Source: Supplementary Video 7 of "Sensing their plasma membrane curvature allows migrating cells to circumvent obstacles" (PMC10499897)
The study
The authors work with HL-60 cells differentiated into motile, neutrophil-like cells (dHL-60). They ask what Snx33, a BAR domain protein that binds curved membrane, does in migration, comparing wild-type cells with CRISPR/Cas9 Snx33 knockouts (Snx33-/-).

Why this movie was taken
It is the knockout half of a pair; Supplementary Video 6 is the wild type. Live cells on fibronectin-coated glass, stimulated with the chemoattractant fMLP, were imaged by TIRFM, which shows only the region next to the glass. Top panel: eGFP-Hem1, a component of the WAVE2 complex (an activator of Arp2/3-driven actin polymerization), in inverted grey, so darker means more signal. Bottom panel: the machine-learning (ilastik) segmentation of WAVE2 signal from the same cell, black on white. It is a computed mask, not a second stain. The printed clock runs from 0 to 60 s over 13 frames, about 5 s apart. Scale bar 10 µm.

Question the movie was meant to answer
Where is the WAVE2 complex at the basal surface of a migrating Snx33-/- cell, how large are the segmented areas, and how do they change over one minute?

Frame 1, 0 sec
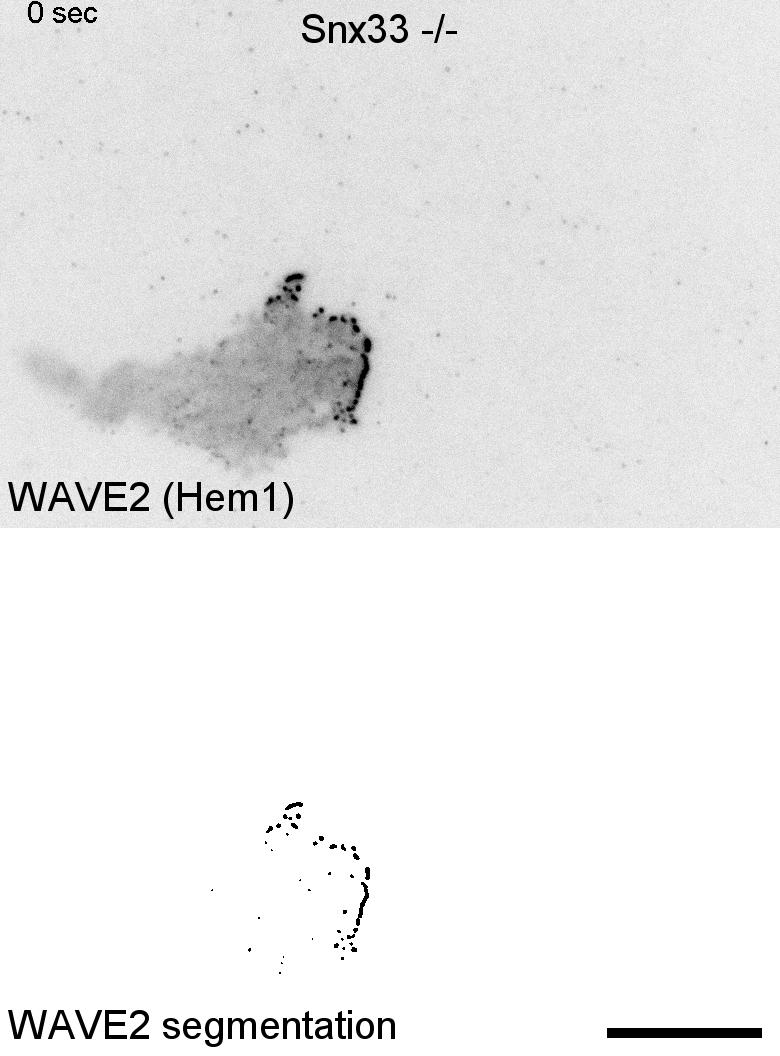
This neutrophil-like cell crawls by pushing its front membrane outward with branched actin. In such cells, Rac and phosphoinositide signals downstream of the fMLP receptor recruit and activate the WAVE2 complex at the plasma membrane. WAVE2 then switches on Arp2/3, and the complex comes off as actin grows, so its patches keep turning over and mark where the cell is trying to protrude. eGFP-Hem1 reports the complex's location rather than its activity, and only on membrane close to the glass. Snx33, which binds curved membrane, is missing here; the experiment asks whether WAVE2 patches keep their normal place, size and dynamics without it, a comparison that needs the wild-type movie.

The cell is already polarized, about 22 µm long, with a narrow, WAVE2-poor tail that is probably its uropod, blurred perhaps because it sits slightly off the glass. WAVE2 is concentrated opposite the tail, in a nearly continuous band about 4–5 µm long that breaks into puncta at both ends. A second, separate cluster caps a small projection on the cell's flank, so the cell may be running two competing protrusion sites. The mask picks out these edge assemblies plus a few specks beneath the body, leaving out the diffuse Hem1 pool. One frame cannot show which site is advancing.

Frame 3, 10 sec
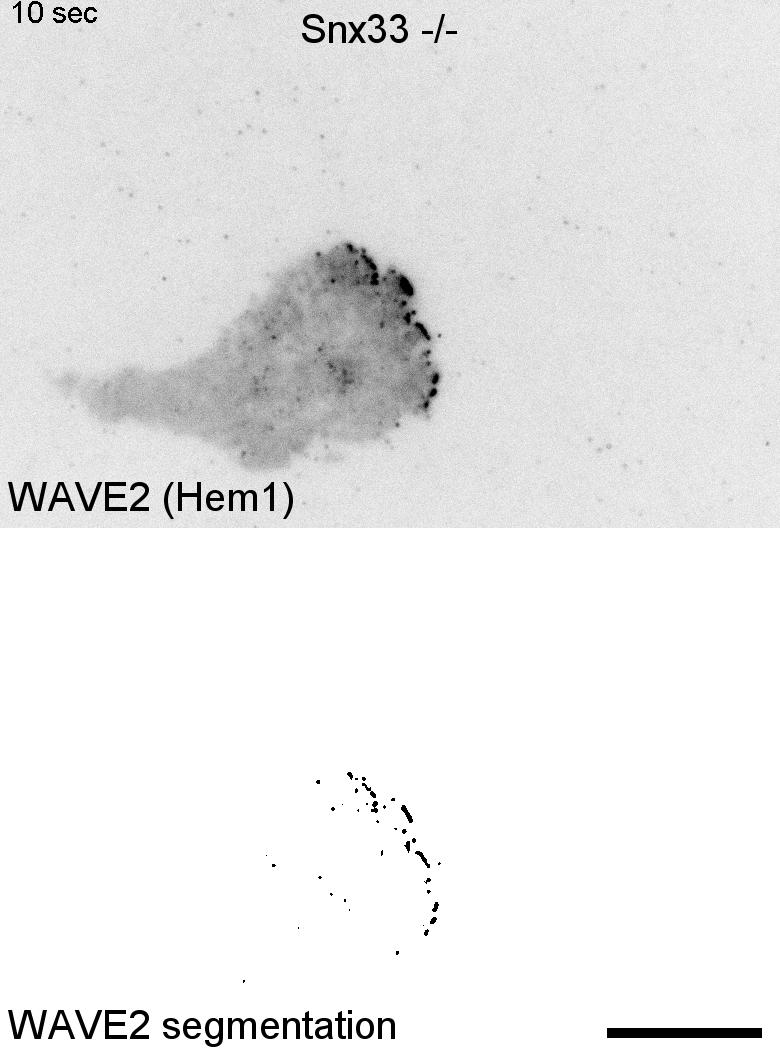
The knockout cell is driving one broad front forward, and its flank projection has merged into it. The main edge advances about 4 µm in 10 s, at a similar pace over both 5 s steps, with WAVE2 staying at the moving margin; this fits Arp2/3-driven protrusion, though actin itself is not labelled. At 5 s the flank projection has reached about 2 µm further out but keeps only a trace of WAVE2, while WAVE2 thickens along the main edge and gathers in the notch between the two sites. By 10 s the front has filled that notch and WAVE2 again lines the corner where the projection was. The two sites have therefore joined; a brief competition for activator or WAVE2 could explain the dip at 5 s, but nothing here reports it.

WAVE2 now lines an arc of roughly 12 µm, but the long band has broken into short segments and puncta. Some puncta trailed the edge at 5 s, probably older assemblies left behind as new ones formed ahead. A loose cluster also appears beneath the cell body, only partly caught by the mask. The tail advances about half as far as the front and the contact area grows by roughly 40%, so the cell is spreading as it moves.

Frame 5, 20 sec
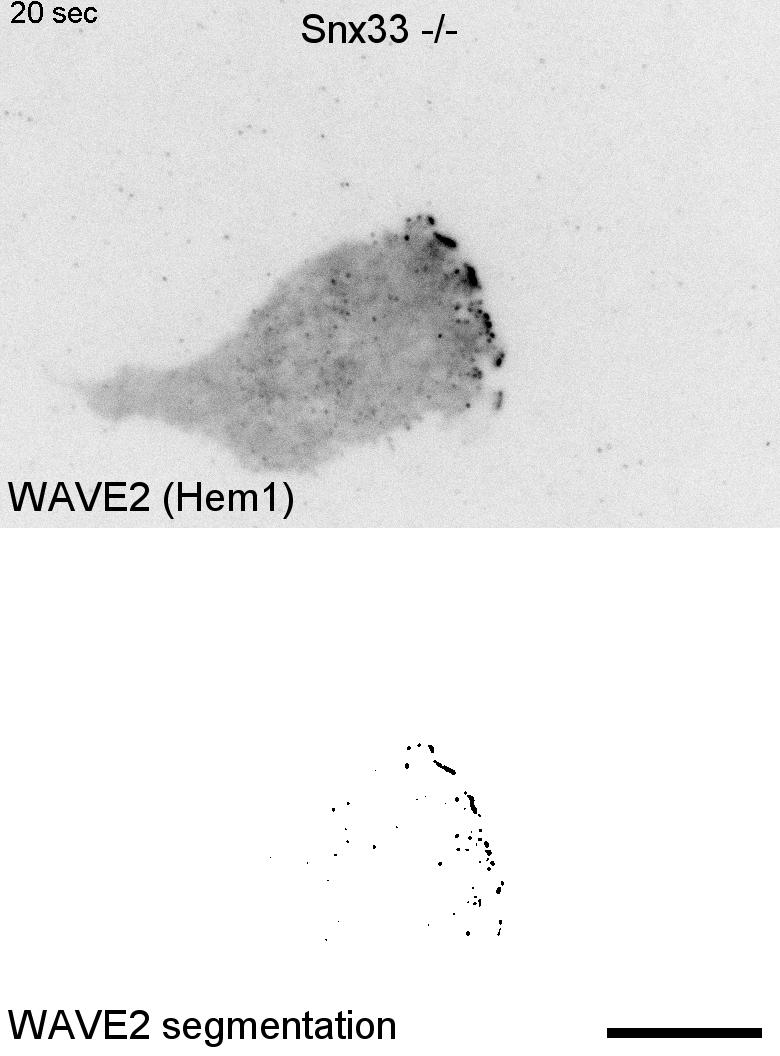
The knockout cell keeps one front advancing by rebuilding WAVE2 at the edge. The margin gains about 4 µm, much as before, and the glass under the 10 s arc is almost clear of strong patches by 20 s. At 15 s WAVE2 was densest, with puncta stacked behind the leading row. One bright punctum near the former edge had vanished 5 s later, which fits rapid shedding behind the moving membrane as actin grows.

By 20 s the arc has thinned to two elongated patches, each about 1–2 µm, on one side and smaller, gappy puncta on the other. At that gappy end, a patch sits ahead of the dim membrane connecting it to the body, so the membrane there may be thin or lifted off the glass. The cluster under the body fades without moving with the front, so it was probably not driving protrusion. The tail draws in by about 1.5 µm, leaving a faint thread, probably a retraction fibre, but this is well short of the front's advance, so the cell keeps lengthening to about 27 µm.

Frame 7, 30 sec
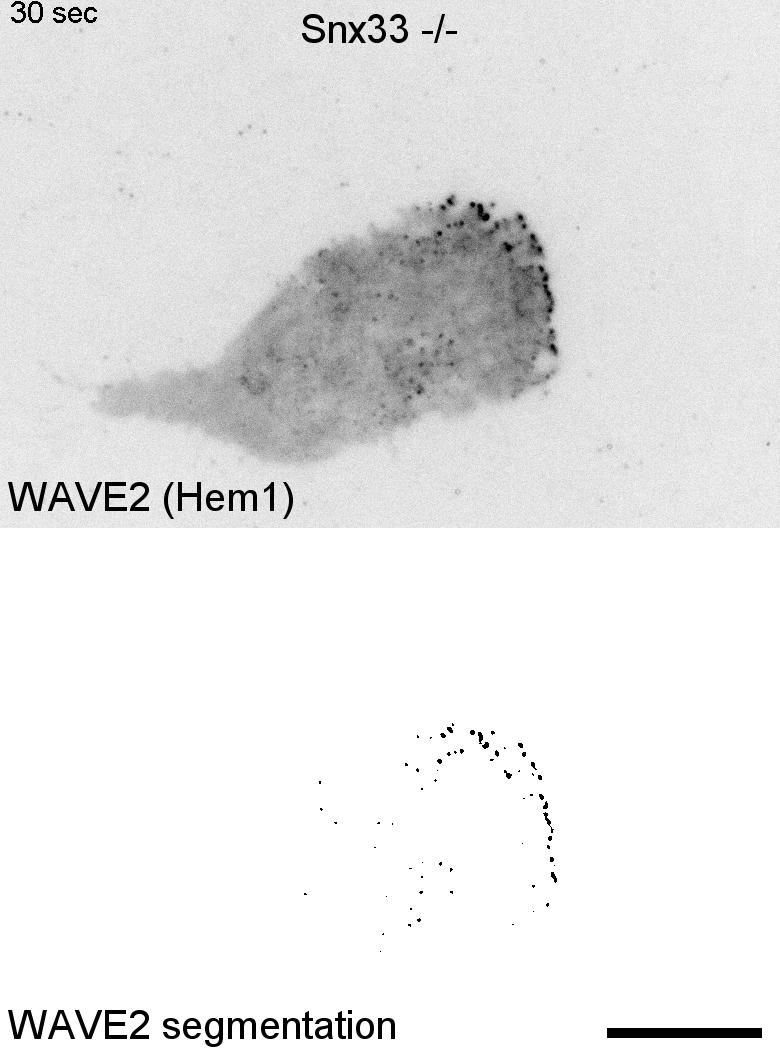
The knockout cell keeps pushing its front forward while its WAVE2 reorganizes from bars into beads. The foremost margin gains about 3.5 µm, more in the second 5 s than the first. At 25 s WAVE2 still forms an elongated strip at the edge, with a short bar about 1–2 µm behind it. By 30 s both are gone, replaced by rows of puncta, some still touching in a thin beaded line along the edge. The mask area in large patches falls steeply while its total hardly changes, so WAVE2 has been redistributed into smaller assemblies rather than lost, and the advance does not require large patches, at least over this interval. The bar was probably an assembly shed behind the edge.

Puncta also spread around one front shoulder onto the flank, where the margin bulges outward; the cell may be widening its protrusive zone or starting to turn. The opposite corner carries little WAVE2, and its dim rim encloses a pale gap, probably membrane lifted off the glass.

A new basal cluster appears far behind the edge, again without local protrusion. The tail shifts less than 1 µm and the cell lengthens to about 30 µm, so the rear still lags.

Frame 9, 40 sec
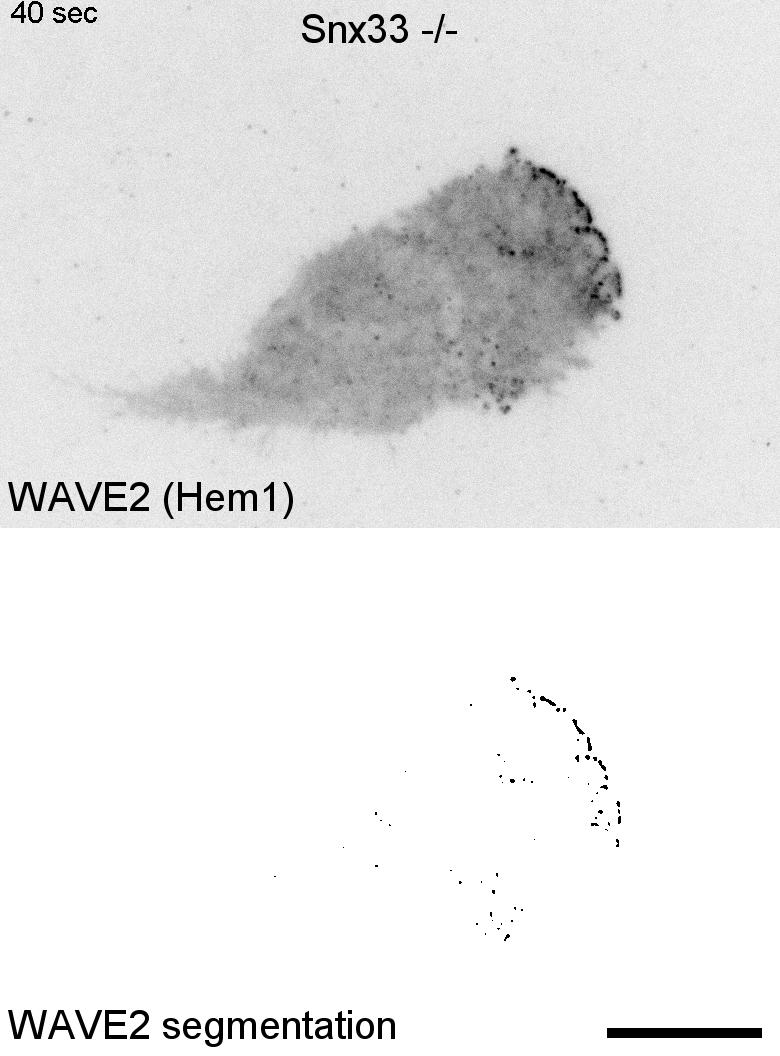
The knockout cell is turning modestly as it advances: WAVE2 keeps forming on one side of its front and fades from the other, which probably steers the turn. The leading margin gains about 4 µm at a steady pace, and the shoulder flagged earlier moves roughly 3 µm outward. The opposite corner stalls by 40 s, nearly bare of WAVE2 and with a ragged, spiky edge, probably where Arp2/3-driven growth has lost out to retraction.

WAVE2 passes through separate blobs at 35 s, then lines the edge at 40 s as thin, scalloped strips up to about 2 µm long. Beads were therefore a passing state, and losing Snx33 does not stop strips from re-forming. Puncta along the flank behind the shoulder disappear, so the strongest WAVE2 lies on the new front, although a short row of puncta remains several micrometres behind it.

The earlier basal cluster fades by 35 s. Another gathers at the trailing flank by 40 s, where the margin barely moves. The rear flank draws in about 2 µm, leaving fine threads that are probably retraction fibres, while the tail narrows.

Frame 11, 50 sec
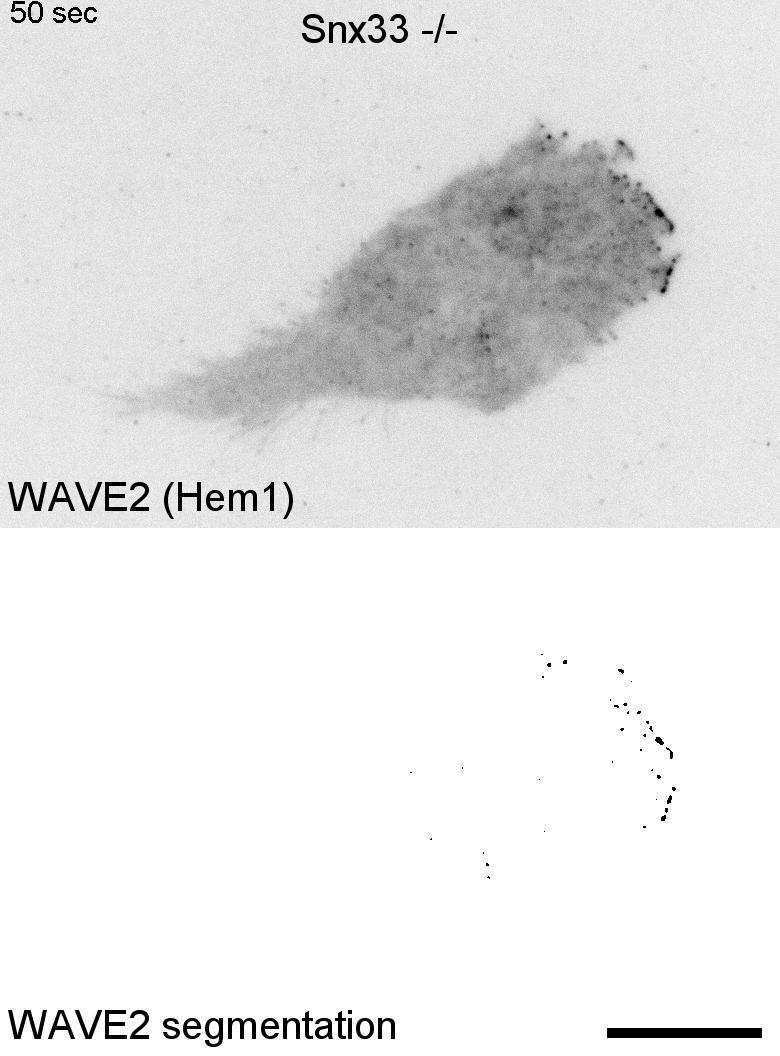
The knockout cell keeps its front moving while WAVE2 fragments and then rebuilds closer to the leading tip. The tip gains nearly 4 µm at an even pace, although by 45 s the scalloped strips have broken into sparse short pieces. Basal WAVE2 signal therefore does not track speed step by step, perhaps because existing branched actin keeps pushing. By 50 s two bars, each about 1–2 µm, flank a notch at the tip, and the lower one has formed where little WAVE2 remained 5 s earlier.

The shoulder extends about 2 µm by 45 s, then stalls with only a few puncta, so the turn may be easing. Isolated patches lie ahead of pale gaps there, probably on lifted or very thin membrane.

The trailing-flank cluster disperses without moving the margin outward. The rear flanks draw inward, probably through myosin contraction, but the tail tip barely follows, and the cell stretches a further 3 µm or so.

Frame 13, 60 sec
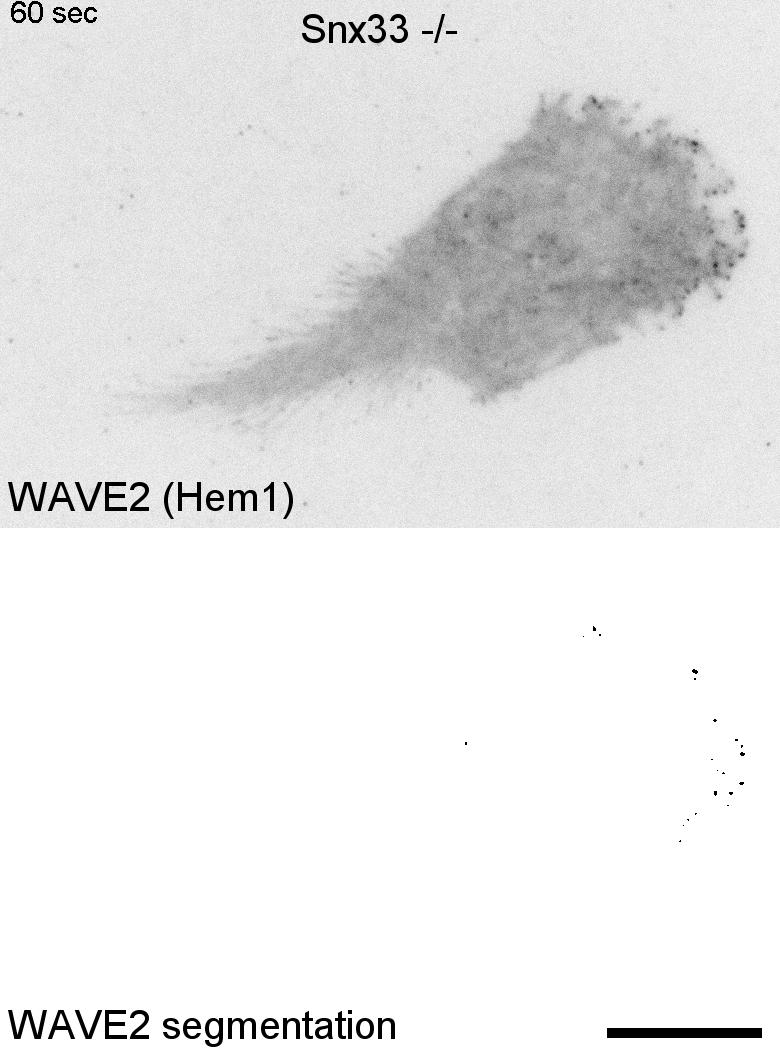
The knockout cell is still pushing its front forward after its WAVE2 bars break up, again separating basal patch size from speed. The tip gains over 4 µm, nearly evenly over the two steps. Both tip bars are gone by 55 s, when a beaded strip about 2 µm long lies farther along the front toward the shoulder; by 60 s only small puncta remain, fainter than the earlier patches, and the segmented area is less than half that at 50 s. Bead arcs enclose pale gaps at the tip, so some of the leading membrane may be lifted or very thin, and TIRFM may miss WAVE2 there.

The shoulder moves outward again by about 1.5 µm, with puncta along its spiky edge, so the stall I noted was only a pause. Puncta also line the opposite side of the tip, and the front broadens.

The rear neck narrows to about half its width, leaving more fine threads. The solid part of the tail now draws in by nearly 3 µm while thread ends stay in place, so the rear is retracting off adhesions that probably still hold, and the cell lengthens by only about 2 µm. WAVE2 thus keeps turning over at the front without Snx33; whether patch size is abnormal needs the wild type.

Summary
A neutrophil-like cell crawls when receptor signalling recruits WAVE2 to its front membrane, where WAVE2 activates Arp2/3 and the growing branched actin pushes the edge outward. Here the Snx33-/- cell starts polarized at 0 s, with WAVE2 in a front band and on a separate flank projection. By 10 s the two have merged into one broad front. The front then keeps a fairly steady pace, about 24 µm over the whole minute, while WAVE2 switches among bars (20 s), beads (30 s), scalloped strips (40 s), bars at the tip (50 s) and sparse puncta (60 s). Strong patches disappear from the glass behind the edge within seconds, which fits the known stripping of WAVE complex from the membrane by actin polymerization and its re-recruitment (PMC8185649). From about 30 to 40 s, WAVE2 favours one side and the cell turns slightly toward it. The rear flanks narrow, probably by myosin contraction, but the tail covers only about 9 µm. The cell therefore stretches from about 22 to nearly 40 µm, its contact area grows about 2.5-fold, and probable retraction fibres stay behind.

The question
In this cell, basal WAVE2 concentrates at the advancing margin, with only transient, weaker clusters beneath the body (10–15, 30, 40 and 50 s). The longest segmented piece shrinks from 3–4 µm (0–5 s) to about 1.5 µm (10–40 s, apart from a 2.4 µm piece at 15 s), then to 0.4 µm (60 s). Many areas are puncta near the optical limit throughout. Total segmented area stays near 2.5–4 µm² until 40 s, halves by 45 s and ends near 0.6 µm². Some specks on the glass fade too, but the diffuse Hem1 signal beneath the cell at 60 s matches that at 0 s, so bleaching alone probably does not explain the loss of patches. Individual patches break up and re-form within 5–10 s.

The wild-type cell of the pair (Supplementary Video 6) also keeps WAVE2 at its front, but as small puncta: its largest segmented area is about 0.13 µm² against 1.0 µm² here, and its total never exceeds about 0.8 µm². Its contact area is also smaller (about 50–100 µm² against 150–370 µm²), but WAVE2 covers a smaller share of it, under 1% against about 2% at 0 s. The pair thus suggests larger, more extensive WAVE2 patches without Snx33, with front localization preserved. One cell per genotype, with possible differences in expression and glass contact, cannot establish it.

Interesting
Front speed stays nearly constant, about 0.4 µm/s, before and after the segmented area collapses. Existing branched actin may sustain the push, or active WAVE2 may sit above the TIRF field. Locally WAVE2 still marks where the edge goes, as the WAVE2-poor corner stalls at 40 s; in other dHL-60 work, WAVE enrichment along the edge correlates with edge velocity (PMC8185649). I am fairly sure of the mismatch over time, but not of its cause. Imaging Hem1 with an actin or Arp2/3 marker by TIRF and lattice light-sheet would separate these.

WAVE2 puncta border or sit ahead of pale gaps at the front (20, 30 and 60 s). The wild-type cell shows the same pattern, and membrane-labelled cells of both genotypes have pale patches at their fronts, so WAVE2 may persist on curved rims of lifted or ruffling membrane with or without Snx33. I am moderately sure of the pattern and unsure about the lifting; Hem1 with a membrane marker in one cell, by light-sheet or interference reflection imaging, would test it.

The tail covers less than half the front's distance, and the cell lengthens by about 1.7-fold. Rear adhesions may release slowly. The wild-type cell also drags a long tail with fibres, so a lagging rear is not peculiar to the knockout; whether Snx33 changes its degree is unknown. Comparing many wild-type, knockout and rescued cells, on lower fibronectin and with integrin and myosin markers, would test it.

